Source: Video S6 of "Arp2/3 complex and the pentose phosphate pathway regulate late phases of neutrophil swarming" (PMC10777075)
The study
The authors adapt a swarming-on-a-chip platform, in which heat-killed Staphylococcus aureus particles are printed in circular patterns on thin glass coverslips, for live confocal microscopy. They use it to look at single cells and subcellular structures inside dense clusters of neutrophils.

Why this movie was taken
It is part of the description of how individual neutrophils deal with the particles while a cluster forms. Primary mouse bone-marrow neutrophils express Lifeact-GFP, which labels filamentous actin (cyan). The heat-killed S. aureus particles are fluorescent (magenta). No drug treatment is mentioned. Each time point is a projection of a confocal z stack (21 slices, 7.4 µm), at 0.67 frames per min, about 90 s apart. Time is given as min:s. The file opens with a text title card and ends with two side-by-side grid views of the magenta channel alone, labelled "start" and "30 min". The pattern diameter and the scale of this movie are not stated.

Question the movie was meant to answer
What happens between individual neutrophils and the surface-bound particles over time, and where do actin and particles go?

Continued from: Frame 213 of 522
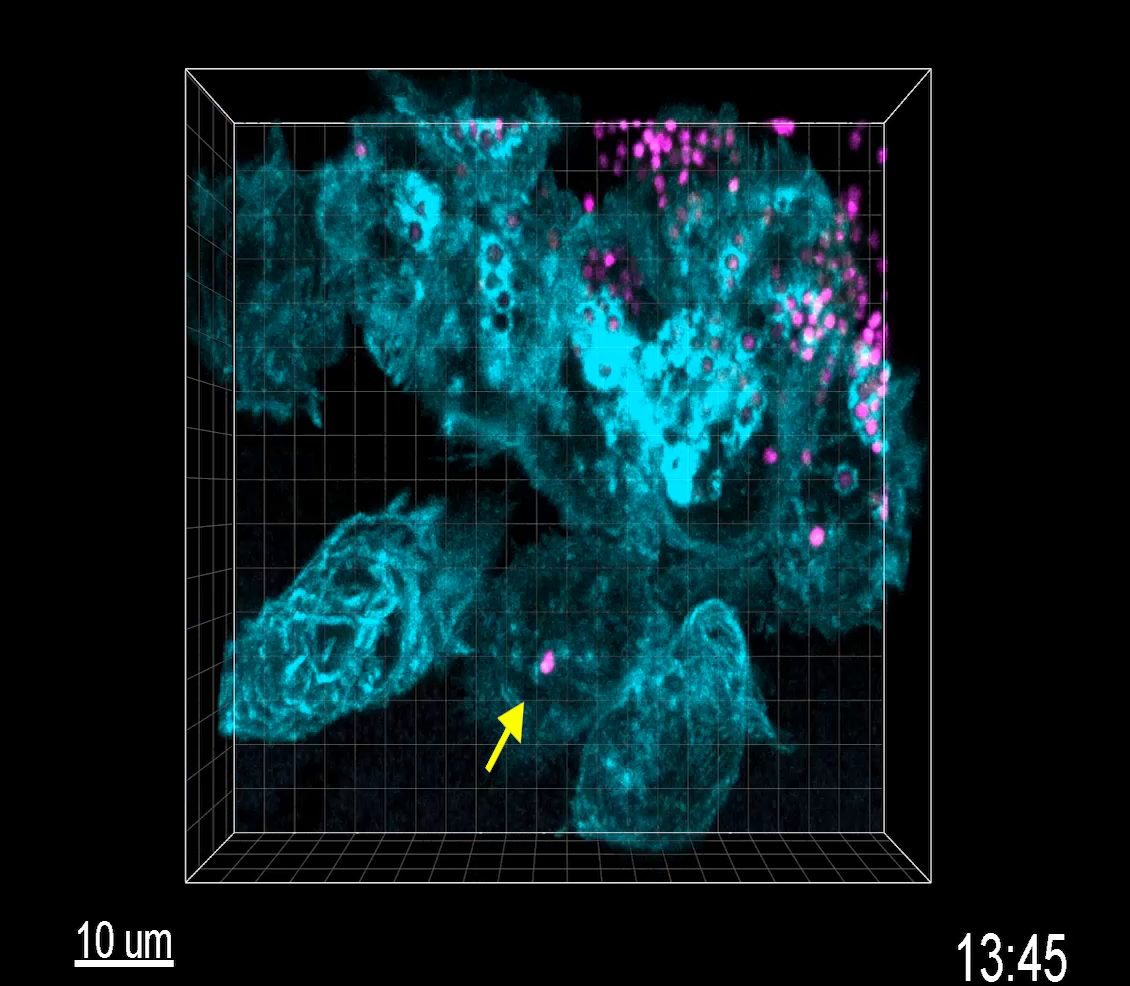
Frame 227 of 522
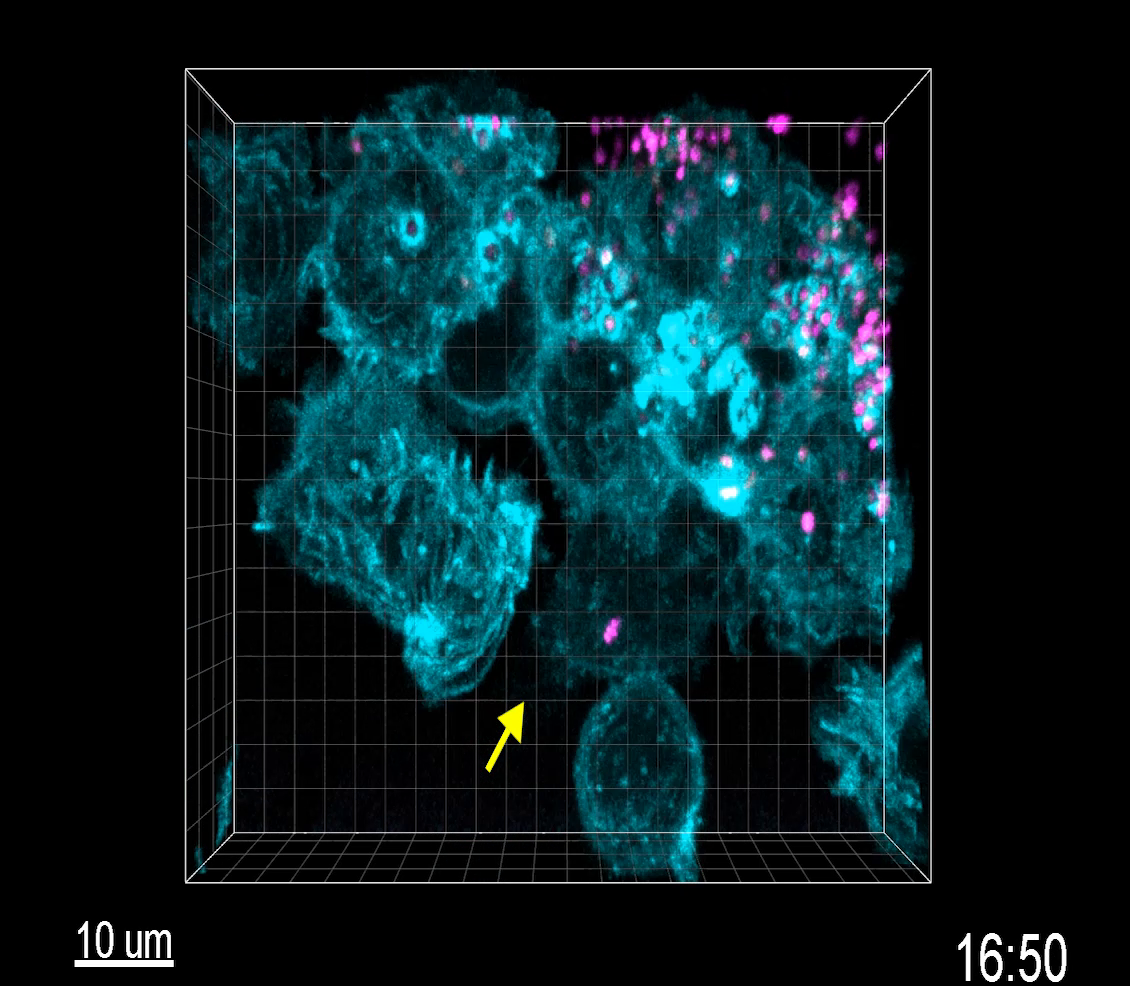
The neutrophils are now carrying captured bacteria while their actin moves to new targets. The outlying target travels about 7 µm in 3 min with the thin cell over it, nearly bare of Lifeact, whereas many patch particles barely shift. That supports capture over drift, although the particle could still be on the cell surface. Its lobed outline at 15:17 suggests two or three cocci, so my earlier "single particle" was probably wrong.

Where the crowded bacteria faded, the Lifeact mass broke into separate rings and clumps by 15:17. One isolated ring holding bacterial signal was gone by 16:50, and the older row of dark-centred rings thinned out. Meanwhile Lifeact edged more particles in the neighbouring group, and a dense focus containing two bright ones appeared. Cells probably recycle a limited actin pool from finished cups to new ones.

The ridged newcomer has spread against the cluster, and another cell has entered nearby, so recruitment probably continues.

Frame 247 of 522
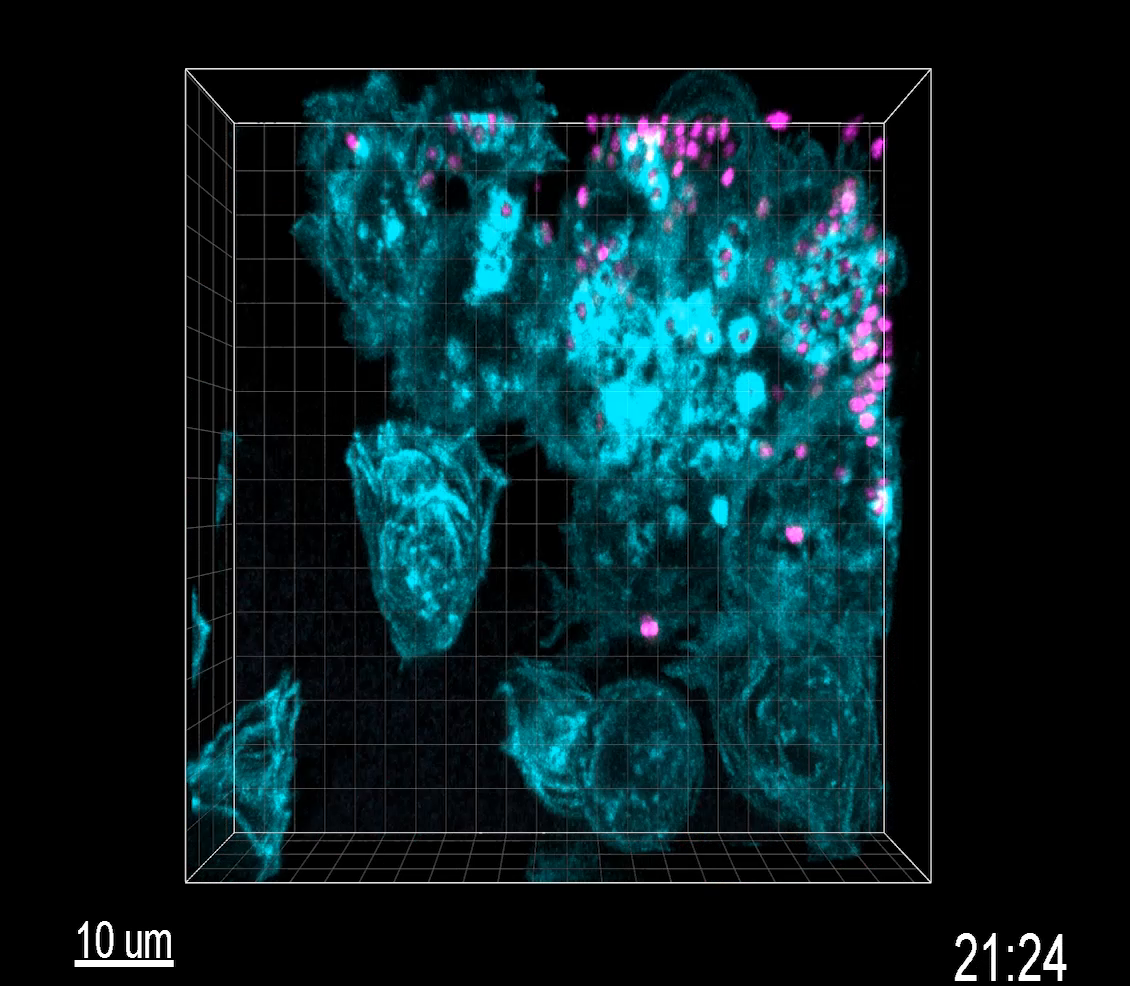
The neutrophils repeat on a second group of bacteria what they did to the first, while the cells around them prove more transient than I suggested. The ridged newcomer had moved away by 18:22, trailing a tapered tail and carrying no visible bacteria. A second elongated cell then appeared outside the cluster, and probably the same cell lies beside it at 21:24. Contact therefore does not guarantee joining, and recruitment probably includes cells that probe and leave.

Over the patch, an enlarged honeycomb encloses the neighbouring group by 21:24, and the bacteria in its middle have fallen to about a third of their 16:50 signal without leaving their places. Particles at that group's outer edge and an isolated one outside it stay bright, so bleaching and focus are poor explanations. Dark-centred rings therefore probably hold bacteria whose label is quenched or broken down. Fresh actin now covers bacteria at the far end. The two particles in the dense focus vanished by 18:22, by transport, masking or signal loss. About 1 µm Lifeact dots without bacteria also appear in a cell beside the patch, perhaps adhesions.

The outlying clump, now resolving into several cocci, stays near the thin cell's shifting margin. It looks almost uncovered at 19:53, so surface attachment remains possible.

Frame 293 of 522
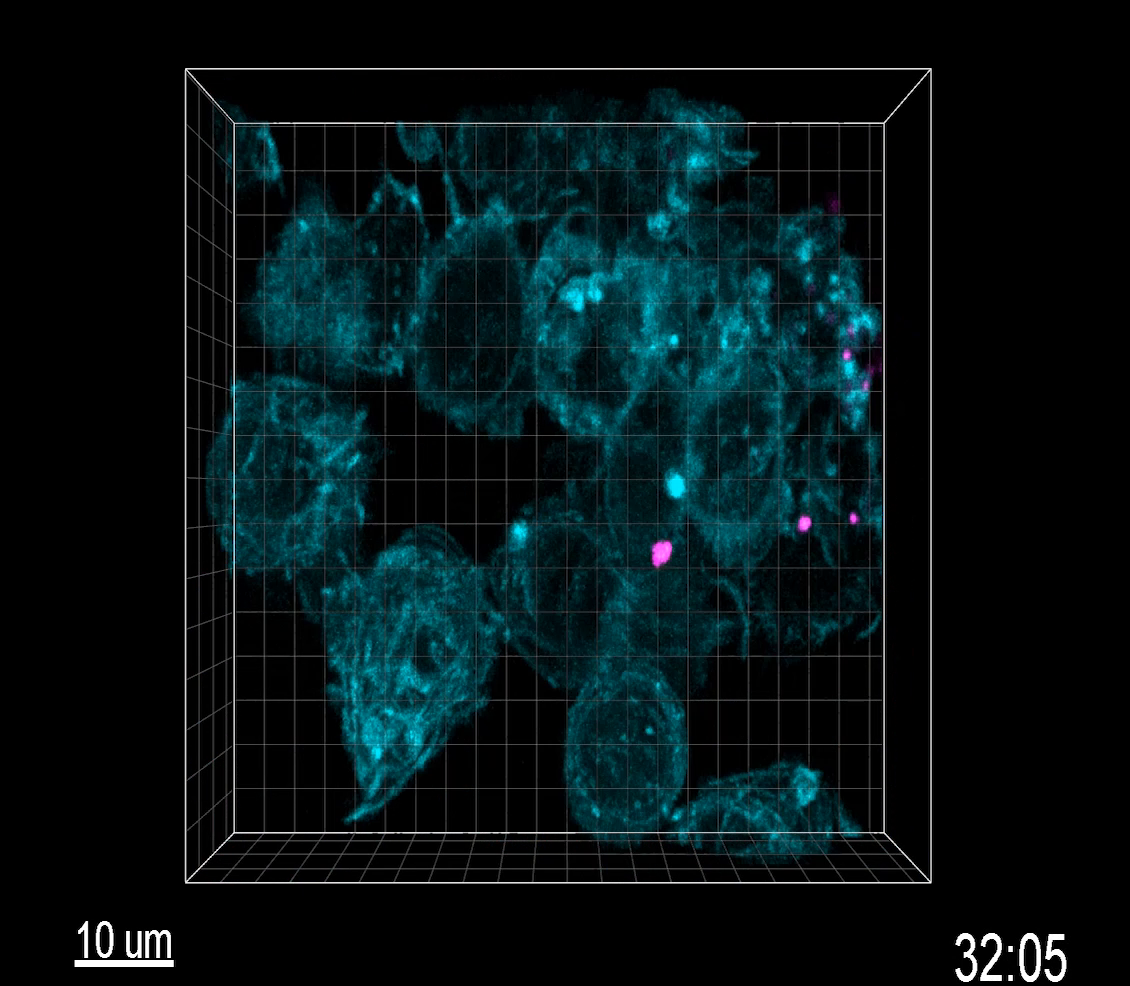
The neutrophils held the dense bacteria in persistent actin cups through 27:30, and the bacteria went on fading inside them. Between 21:24 and 27:30 the signal of the honeycombed group fell to about a third, and that of the far group, covered by actin from about 22:54, did the same. An isolated particle outside the honeycombs stayed nearly as bright as before, so bleaching or defocus is unlikely to be the main cause. The surviving particles barely moved. These rings lasted at least 6 min, so actin turnover at the patch is slower than my recycling account implied. In other work, neutrophil oxidants bleach GFP in engulfed *S. aureus* but leave a more stable dye bright [PMC9900177]. Quenching or breakdown in cups or phagosomes is therefore plausible here, though the label is not named.

The loss at 32:05 is different: ringed, bare and distant particles vanish together within 90 s, including one on glass no cell had touched. The remaining cells show smooth cortical outlines with dim centres, so the imaged volume probably moved above the glass.

The outlying clump is still bright and has moved roughly 5 µm toward the cluster with cells over it, which strengthens capture. Around the cluster, neutrophils continue to arrive, change shape and depart.

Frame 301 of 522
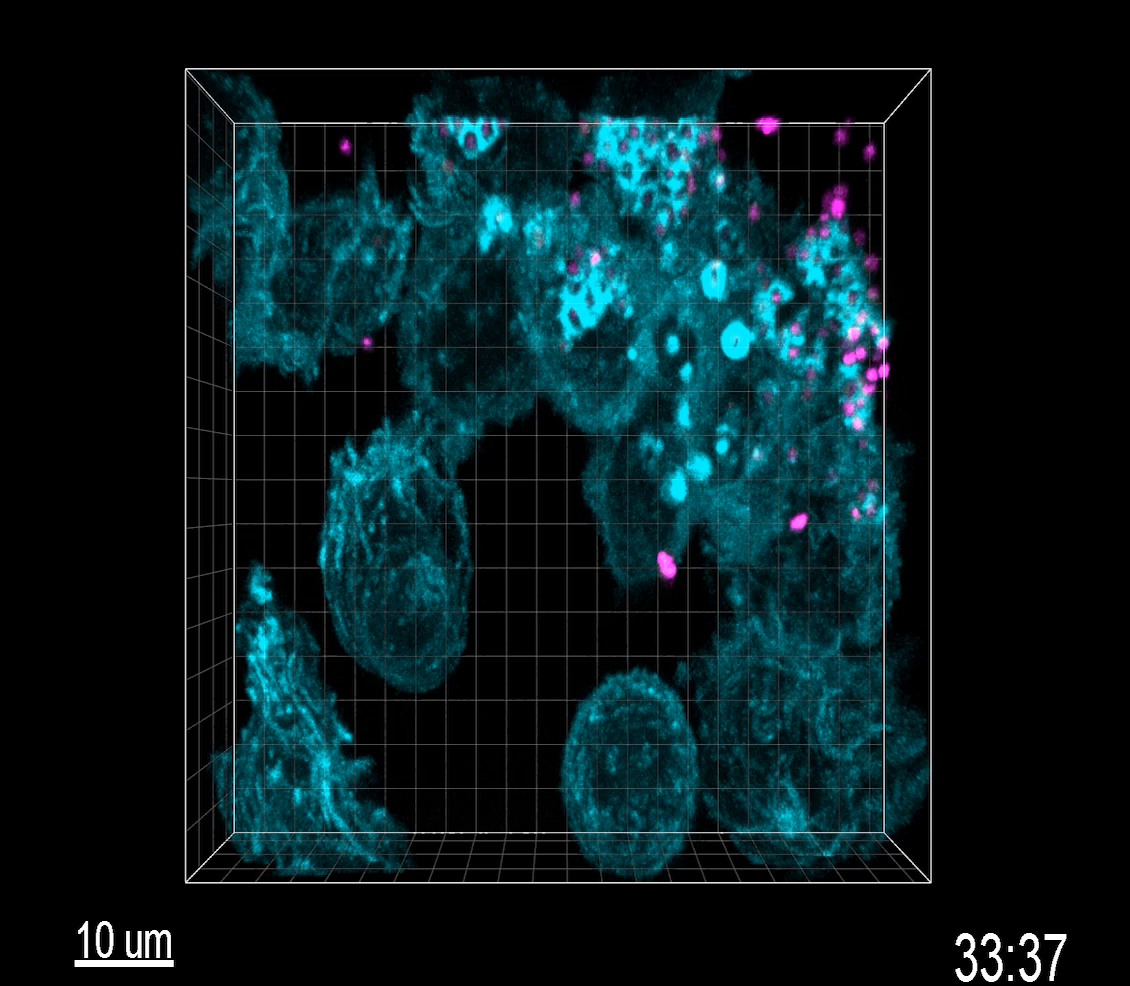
The neutrophils had not emptied the patch: by 33:37 many bacteria are back, including small particles on bare glass, along with the actin honeycombs around them. Cells could hardly return so many particles to the surface in 90 s, so the loss at 32:05 was mainly a focus shift. The return also separates focus from real loss. The first crowded group does not reappear, and the far group is much dimmer inside its honeycomb than at 27:30, while the isolated particle has regained nearly all its brightness.

That shift is informative about depth. The dense cups probably form on the cells' undersides, against the glass, while their upper cortex stays smooth. The outlying clump and a second bright target stayed visible at both focal levels, so they were probably lifted off the glass, which supports capture, although the clump now sits at a cell margin and could still be surface-bound.

Two bright rings, about 3 µm wide, have dark centres; they may be actin-coated phagosomes with lost label, or fluid-filled vacuoles. Outside the cluster, elongated cells with lengthwise actin bundles keep changing position, while one oval cell stays nearly in place.

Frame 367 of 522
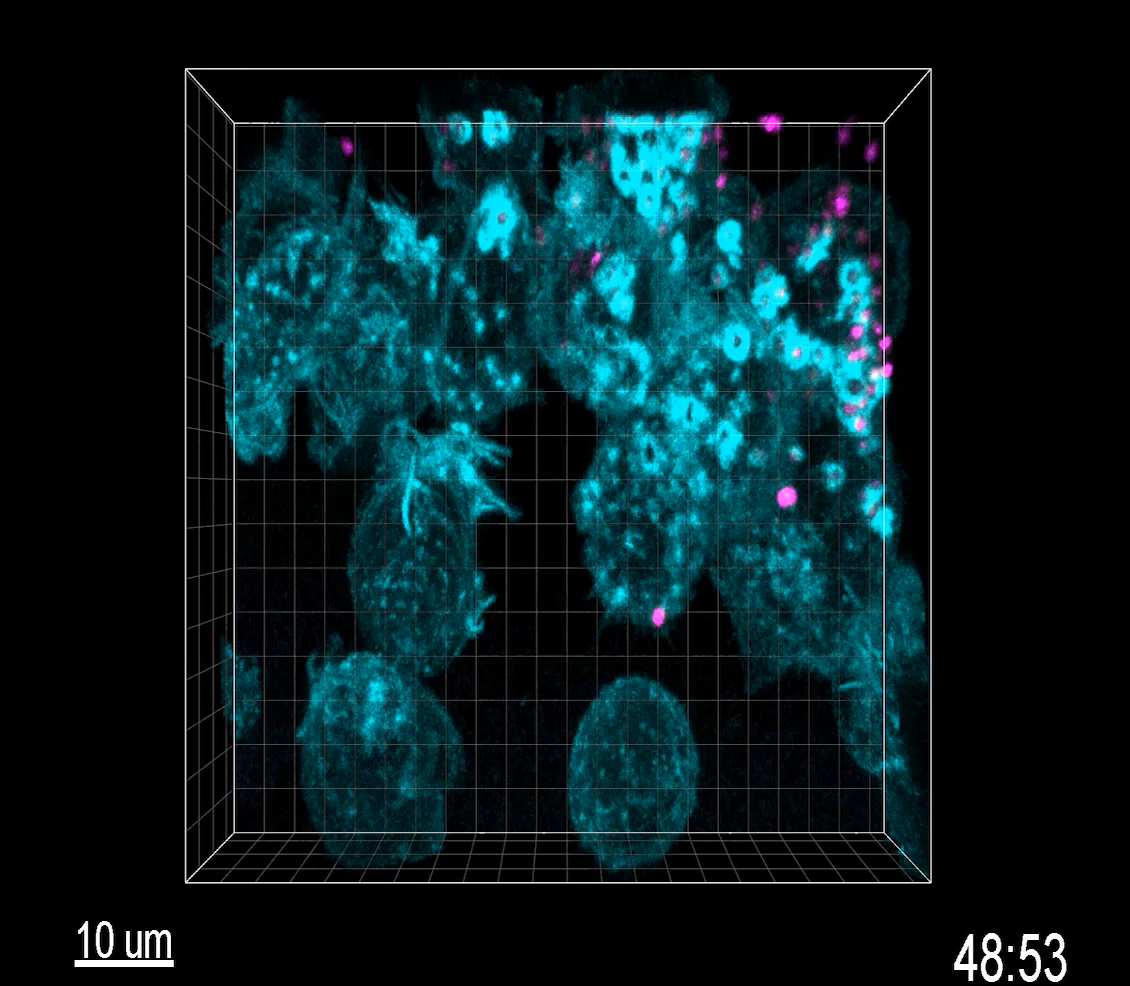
The neutrophils still hold the remaining dense bacteria in place, and one moves a single particle across the glass. That particle lies at 33:37 on glass that was bare at 27:30, so a cell probably brought it there. It shifted about 2 µm as a cell passed over it at 35:09 and was gone by 36:38, while a nearby isolated one never moved. Transport by cells is likely, but its release onto the glass suggests it was not securely internalized; its fate is unseen.

The main actin honeycomb has kept its place for 15 min around bacteria that are mostly faint. One dark-centred ring also stayed put while cells shifted around it, so an anchored cup now seems likelier than the mobile phagosome I suggested.

From 36:38, many cells beside the patch show the roughly 1 µm Lifeact dots, mostly without bacterial signal. They vanish at 45:50, when focus rises again, then return, placing them on the undersides; they are probably podosome-like adhesions. Both bright outlying targets persist through that shift, and the clump follows its cell's advancing margin by about 5 µm, again supporting attachment to cells.

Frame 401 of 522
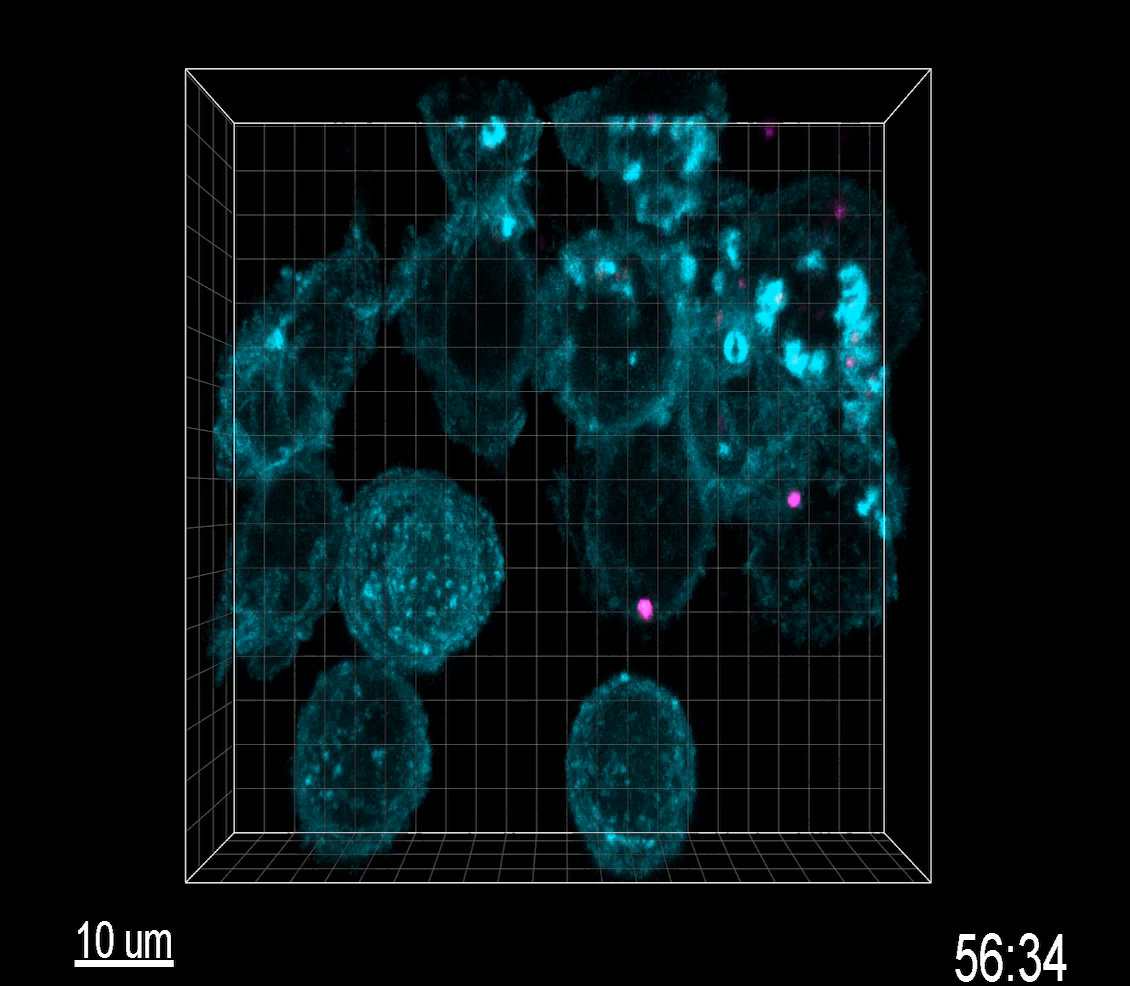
The neutrophils over the patch keep their cups without clearing it, while a cell beside the cluster loses its polarity. At 48:53 that cell has spiky Lifeact ruffles facing the cluster; they become a ridged arc at 50:25, shrink to a thin lip by 55:02, and by 56:34 the cell is nearly round with scattered surface dots. Branched actin probably drove the ruffles, which withdrew without visibly capturing bacteria. A changing or weakened chemoattractant signal could explain this, but so could contact with neighbours.

Focus rises at 51:56 and 56:34. Bacteria dim and return in place at 53:29 and 55:02, so their scarcity at the end is not removal. The adhesion-like dots behave the same way, supporting their place on cell undersides. Some thick actin clumps and the stationary dark-centred ring persist at the higher focus, however, so my restriction of the dense cups to the undersides was too strong: some probably extend up into the cells. Both outlying targets also remain visible, with little net travel.

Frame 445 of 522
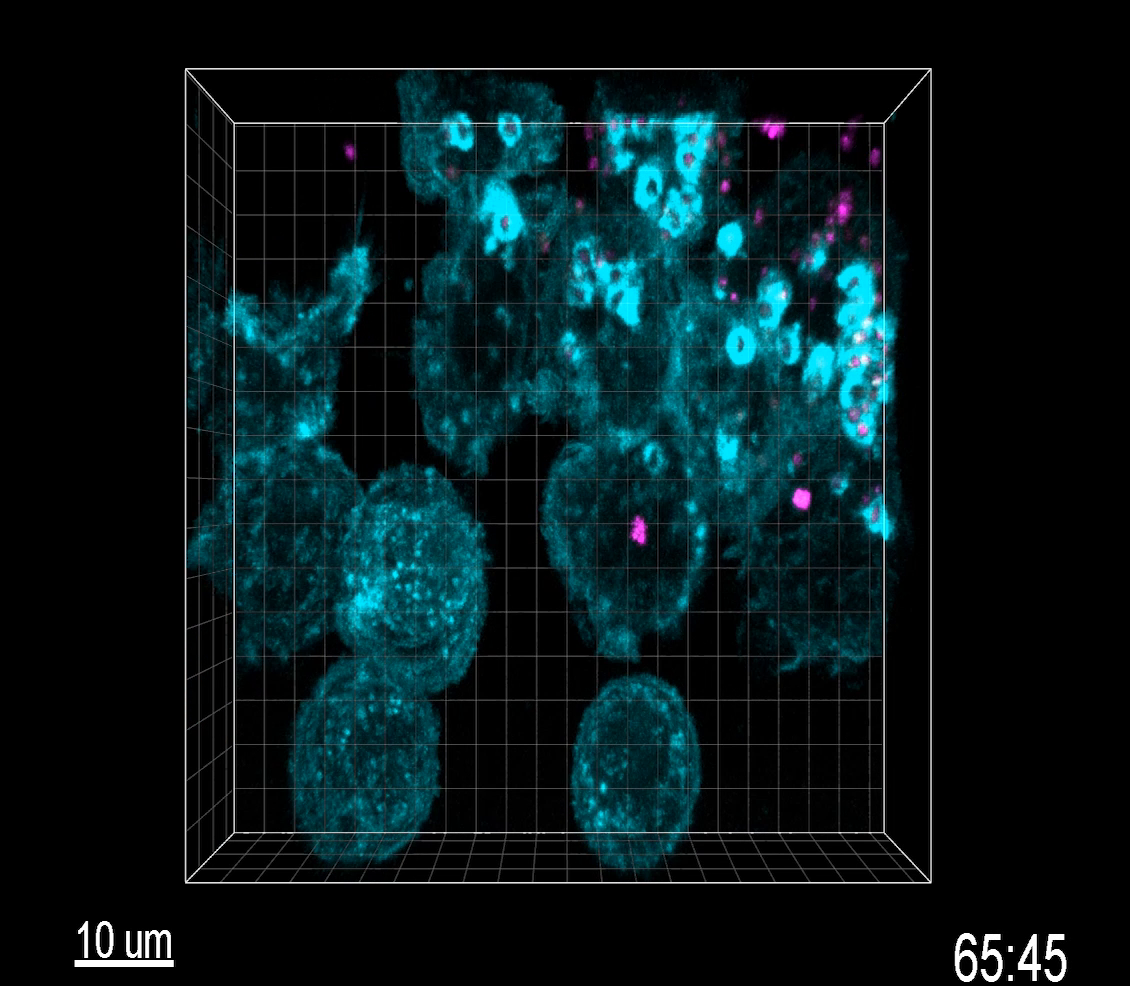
The best-tracked neutrophil now draws its bacterial clump inward, away from the cell margin. The clump sits at the margin until 59:39, then moves in steadily and reorients, reaching the Lifeact-poor interior by 65:45, roughly 5 µm away, while the cell barely shifts. No actin coat accompanies it. A sealed phagosome hauled inward along microtubules now seems likelier than the surface attachment I kept open at the margin; dynein contributes to such transport in macrophages [PMC5719076]. Retrograde cortical flow could also carry a surface-bound clump.

Over the patch, focus returns by 58:07 and bacteria reappear inside persistent thick actin rings, most of them faint; the stationary dark-centred ring also remains. Rings that outlast most of their bacterial signal need not be cups still trying to close. The adhesion-like dots in a neighbouring cell thin out at 65:45, but bacteria near the glass dim at the same time, so a small focus rise explains this at least as well as disassembly.

Outside the cluster, one cell, probably the same throughout, rounds up and then repolarizes, extending an actin-tipped protrusion without capturing visible bacteria.

